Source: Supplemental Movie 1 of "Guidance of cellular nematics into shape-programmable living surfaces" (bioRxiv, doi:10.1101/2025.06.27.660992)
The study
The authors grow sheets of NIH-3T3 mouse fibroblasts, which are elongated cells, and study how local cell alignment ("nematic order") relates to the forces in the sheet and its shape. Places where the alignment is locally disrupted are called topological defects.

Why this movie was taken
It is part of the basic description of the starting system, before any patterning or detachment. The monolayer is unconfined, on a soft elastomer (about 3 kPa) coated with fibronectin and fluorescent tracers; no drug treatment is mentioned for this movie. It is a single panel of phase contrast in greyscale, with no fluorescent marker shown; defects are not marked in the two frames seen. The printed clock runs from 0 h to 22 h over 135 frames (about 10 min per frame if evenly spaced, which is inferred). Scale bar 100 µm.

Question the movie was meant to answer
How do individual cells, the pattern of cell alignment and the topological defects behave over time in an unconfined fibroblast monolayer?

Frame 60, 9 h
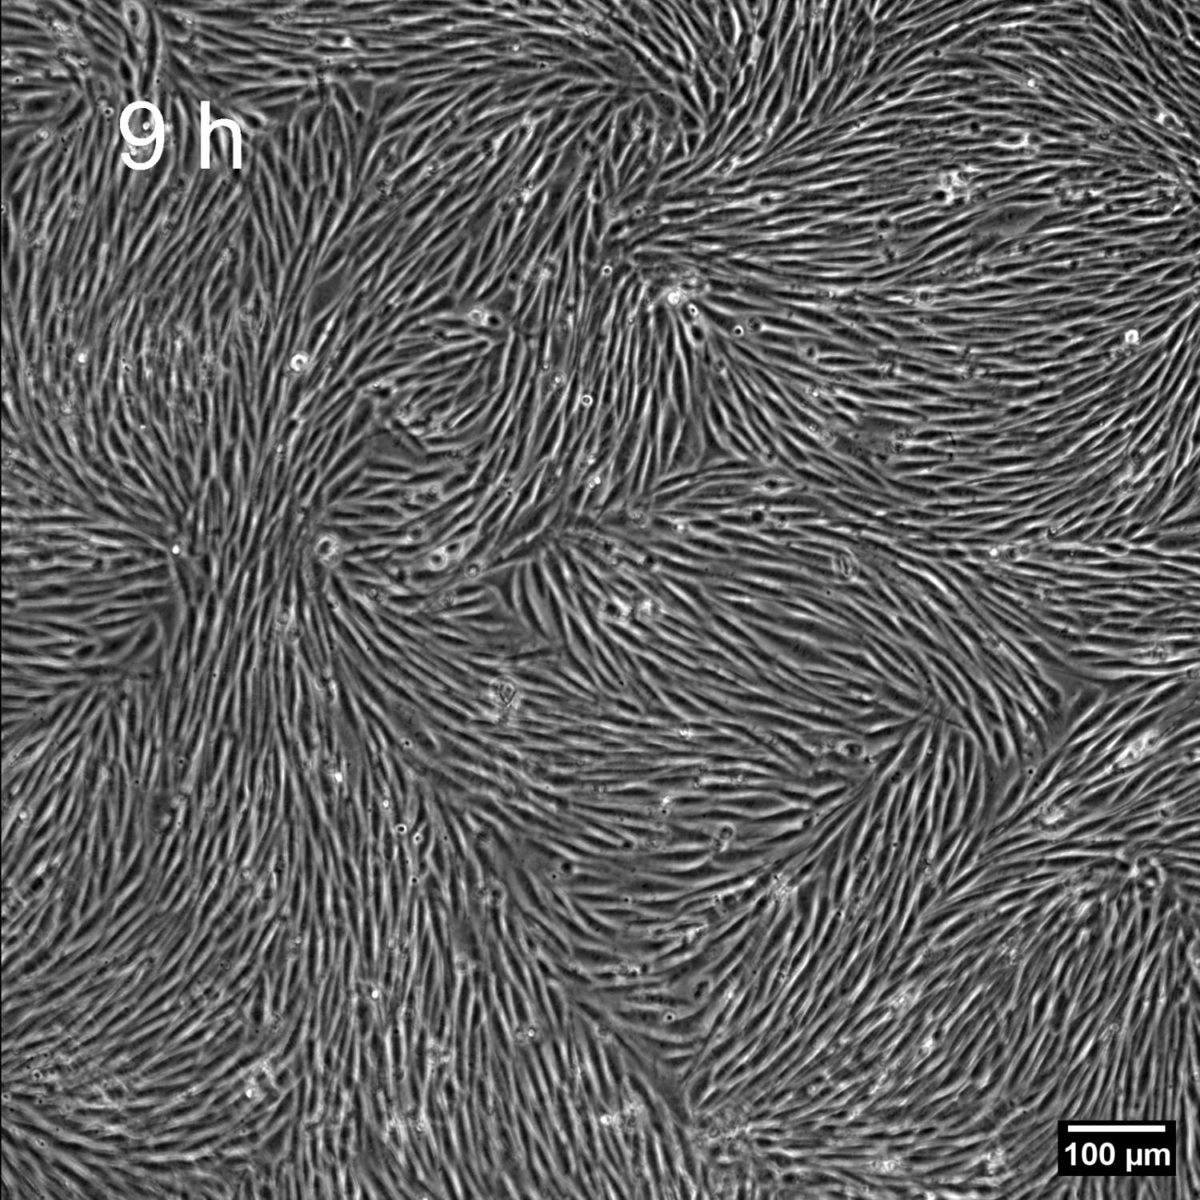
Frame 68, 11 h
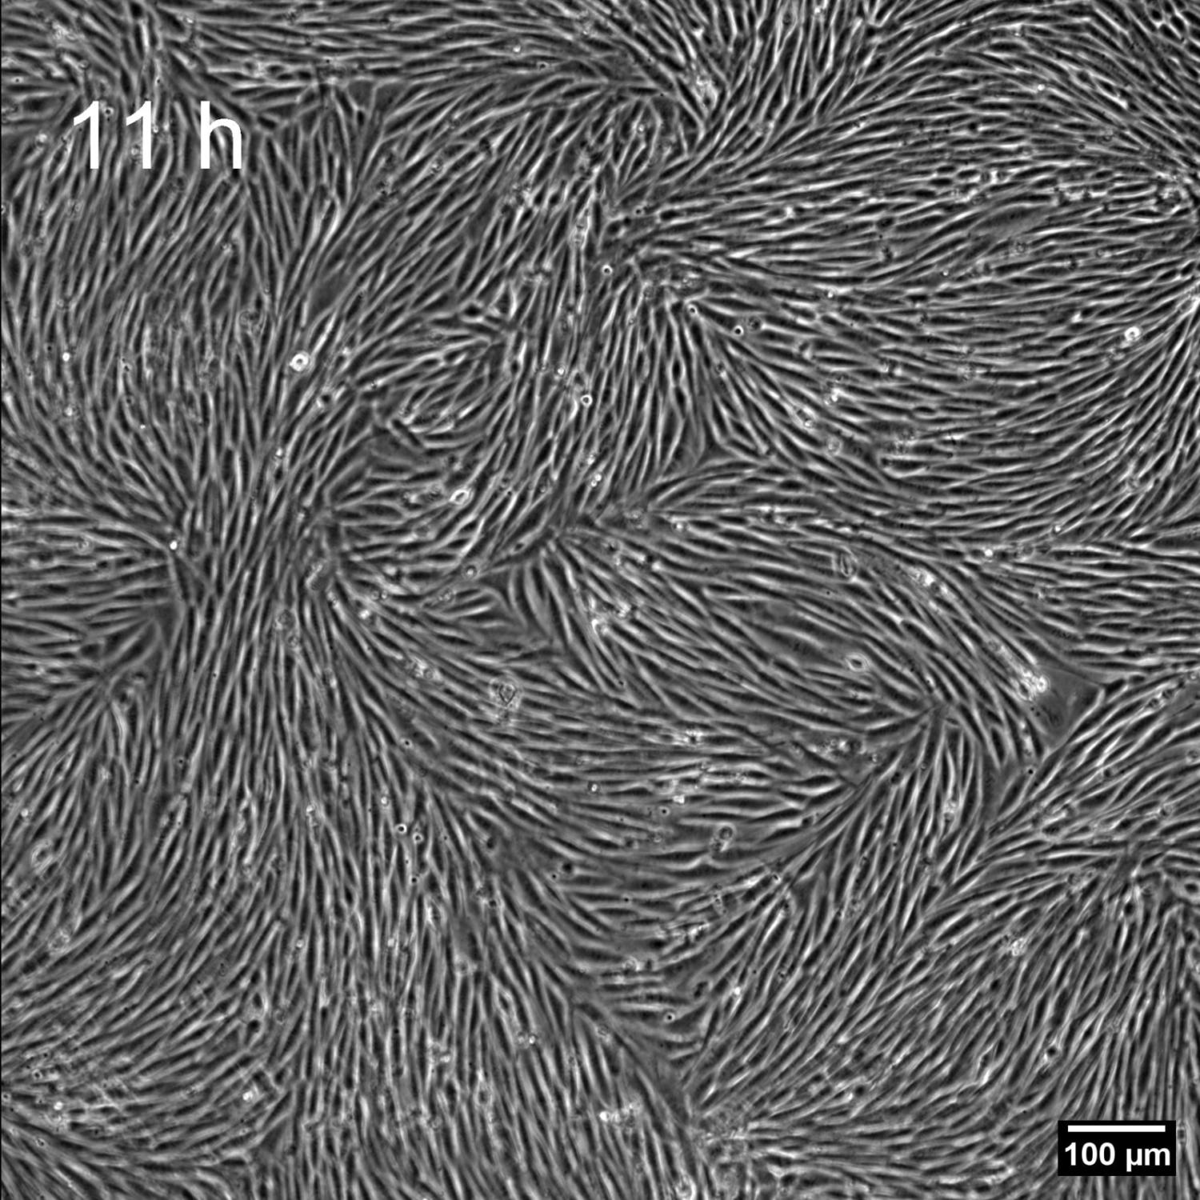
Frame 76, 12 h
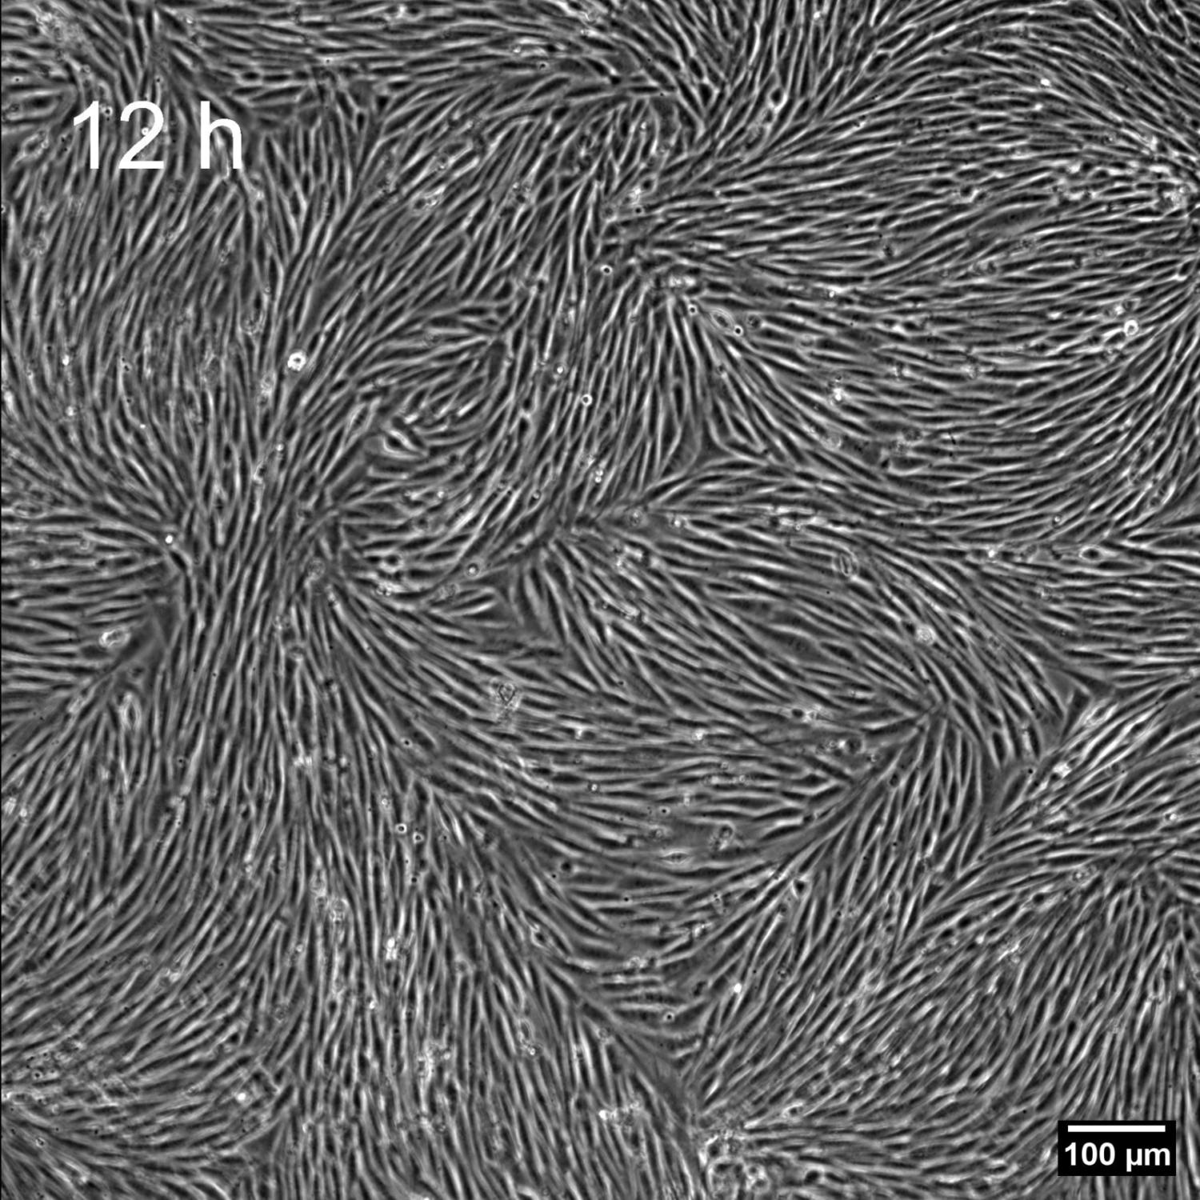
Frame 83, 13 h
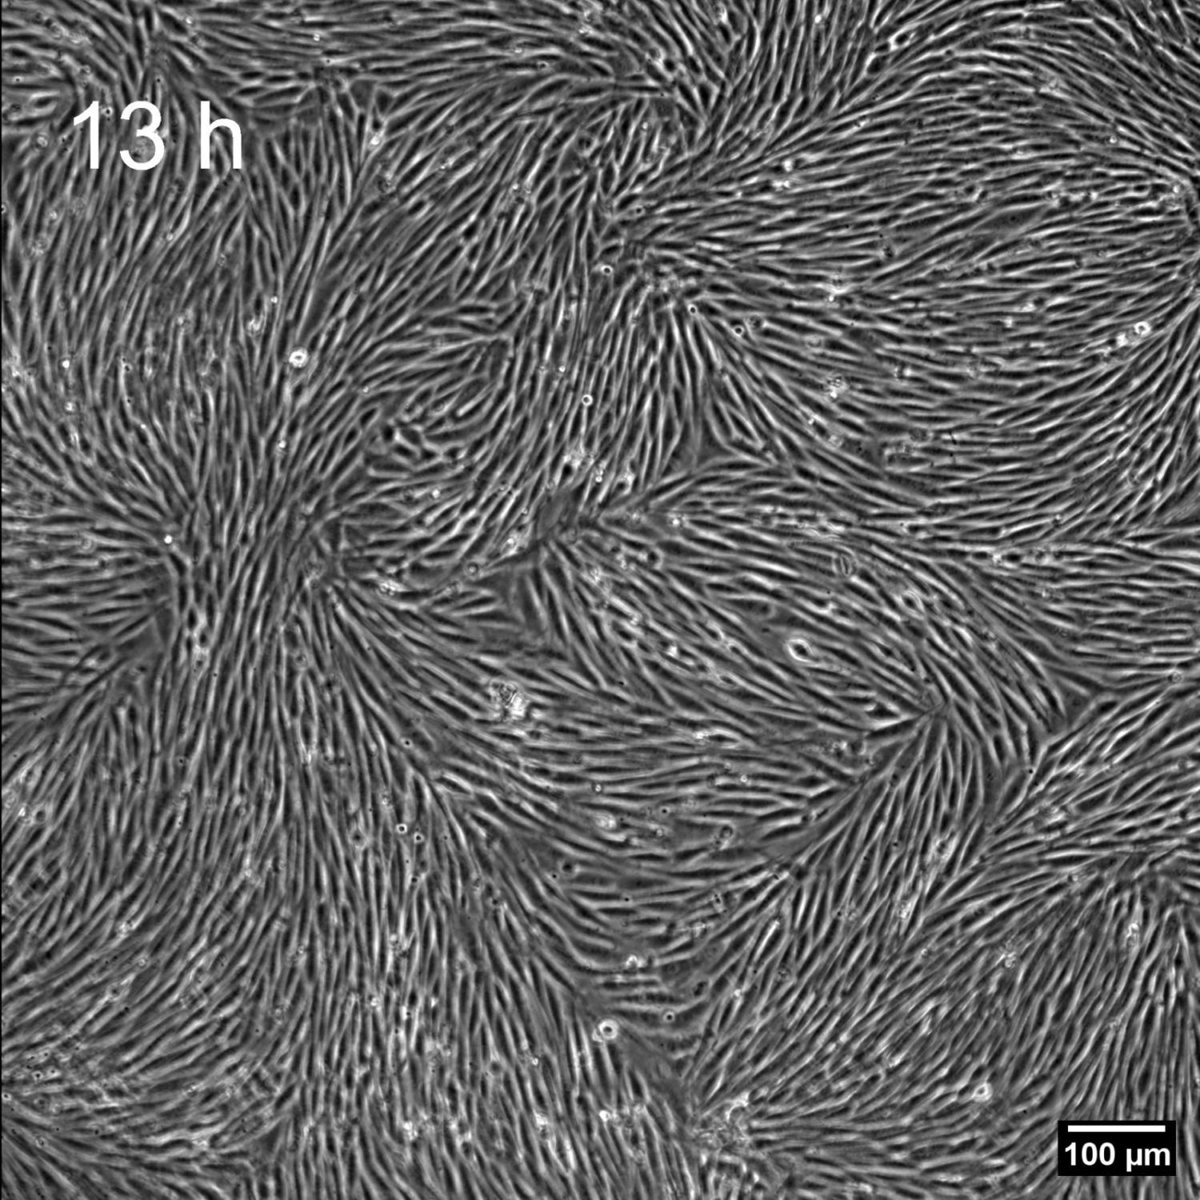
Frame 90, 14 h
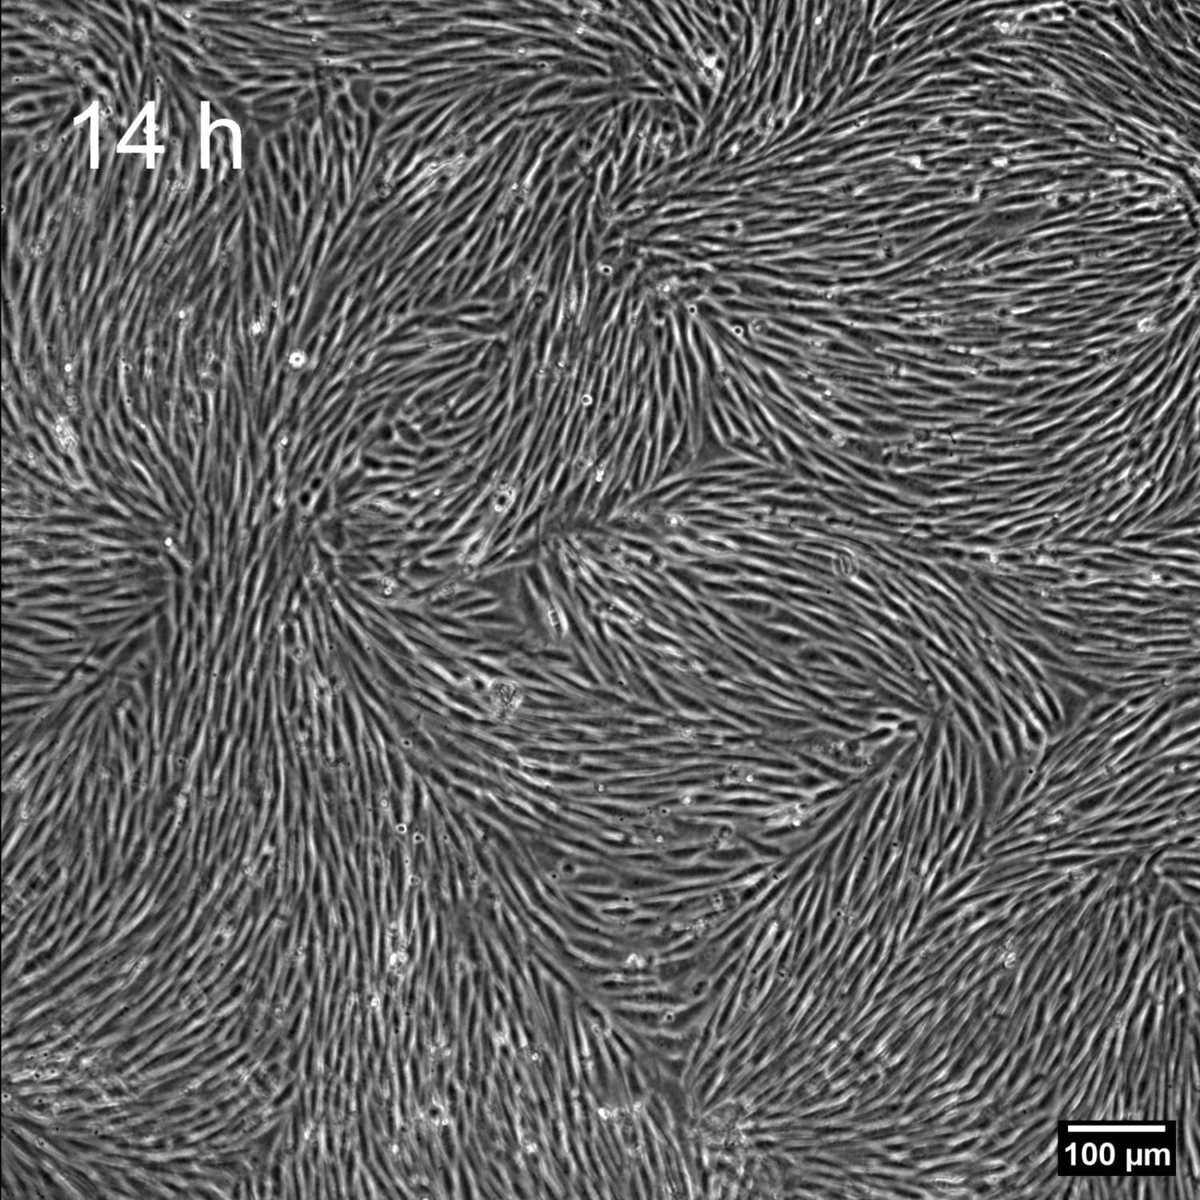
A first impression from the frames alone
Proliferation without visible slimming: where do the daughters go?. Seen: probable divisions continue to the end, loose ground is mostly gone by about 9 h, few cells clearly die, yet file spacing was estimated as constant at about 15–16 µm. Inference: added cells must shorten along the file, overlap in height, leave the field, add files in only some places, or be fewer than the rounding events suggest. Established: NIH-3T3 cells normally slow their proliferation when confluent, so continued rounding is notable. Hidden shortening or local multilayering would change how density and stress are read in such sheets.

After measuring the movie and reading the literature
Packed fibroblast rows keep spacing as cells shorten
In one movie of a full sheet of aligned fibroblasts, cells go on dividing and the texture along the rows becomes shorter while, across the whole field, the distance between rows hardly changes, which suggests that at least some of the added cells fit in by being shorter.

The first reader saw fibroblasts still dividing in a full sheet while rows kept their spacing, and asked where the daughters go. What would settle it cannot be run here: there is no live nuclear label, no height and no daughter tracking.

The field-wide observation holds. Row spacing stays near 16 um in all 24 frames sampled, by a measure that registers a 5% shrink. Rounding events do not decline: 632 began after frame 60, of which I judge roughly three quarters to be divisions. But in the parallel column, named as the clearest place, spacing is too variable to call and late slimming up to about 8% is possible.

What was missed is length. Texture length along the rows is flat to about frame 54 (8.7 h), then falls 13%, in 4 of 4 quadrants. Blur has the opposite effect. Averaged over 288 rounding events, length steps down at the site while spacing there does not. Event by event the effect is modest: 209 of 294 sites are shorter 16 frames later, against 174 of 295 controls, and by 34 frames controls have partly caught up. An automatic test for end-to-end daughters proved unspecific. By eye about 16 of 48 strips show a clear end-to-end pair and 1-2 a side-by-side pair.

So shortening along the row is probably one destination. Leaving the field is rejected. Overlap in height is untested, and might itself shorten the texture. Shortening could hold about 15% more cells against a rough 20-35% gain, so the balance probably needs something more, or the cell number is wrong. In the growth movie S6, length falls in 3 of 3 panels, but spacing is not clearly constant.

The paper links rising traction to possible proliferation, shows finer texture late in unconfined sheets and multilayering in confined ones, without measuring length or spacing in time in the passages and figures I opened. Traction turns upward at 7-8 h; a link with shortening is only an inference.

The result is expected from published work. Dividing myoblasts partly rejoin dense aligned layers in their own orientation, and modelled fibroblasts become less elongated with density. Continued division is unsurprising in 10% serum. The puzzle is mostly ordinary crowding; the one-axis pattern, in one movie, is the small remainder of interest.

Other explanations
- Overlap in height (parallel multilayering): about 55% as a contributor, about 20% as the largest. For: contrast falls, and Fig. S6 shows height up to about 25 um in confined sheets. Untested here, and overlapping cell ends could themselves shorten the texture.
- Slimming or new rows: about 10% field-wide as a main route; 30% that some occurs locally, as the column and Movie S6 panel 3 hint.
- Outflow through the edge: under 5%. Net divergence is -0.02 +/- 0.03 %/h in 13 frame pairs; imposed 0.6 and 2 %/h were read as 0.63-0.65 and 2.03-2.05.
- Most roundings are not divisions: about 10%. Audits put divisions near 70-80% late, but about a third of the later 48 strips were clear pairs.
- Death balancing division: about 10% as a large term; floated-off cells unseen.
- Focus or contrast artefact: about 10%. Blur acts the other way, but the zero-crossing width across rows grew from 4.2 to 4.5 um, a sign of some optical change.

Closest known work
- PMC10019763 (opened), nearest: in C2C12 myoblasts, cells dividing in the dense confluent layer 'could not intercalate', partially joined layer 1 keeping their orientation and built layer 2 ('parallel bilayering'). Same: oriented insertion after confluence. Differs: their emphasis is thickening.
- PMC10372565 (opened), 3T6 fibroblasts: in simulation aspect ratio falls as cells proliferate, and division along the long axis is an assumption of the model. Same: crowding makes cells less elongated. Differs: no event-aligned measurement in the passages read.
- PMC8478414 (not opened, abstract only): confined rat fibroblasts become compact.
Left as new: only the measurement in one NIH-3T3 movie that length falls after gap closure while field-wide spacing does not.

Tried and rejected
- Dark-body counts as cell number: 957 to 1,018 to 983 per mm2, flat, which speaks against a rise if taken at face value; bodies merge as contrast falls, so not relied on.
- Automatic end-to-end pair test: not specific to the row direction.
- Raw bright-spot counts: merged and audited.
- Random controls had wider spacing at baseline (about 17.1 against 15.7 um) than event sites; recentring on dark bodies did not remove this.
- Edge outflow: rejected.
- Column spacing: too noisy to settle.
- Movie S2: unsuitable.

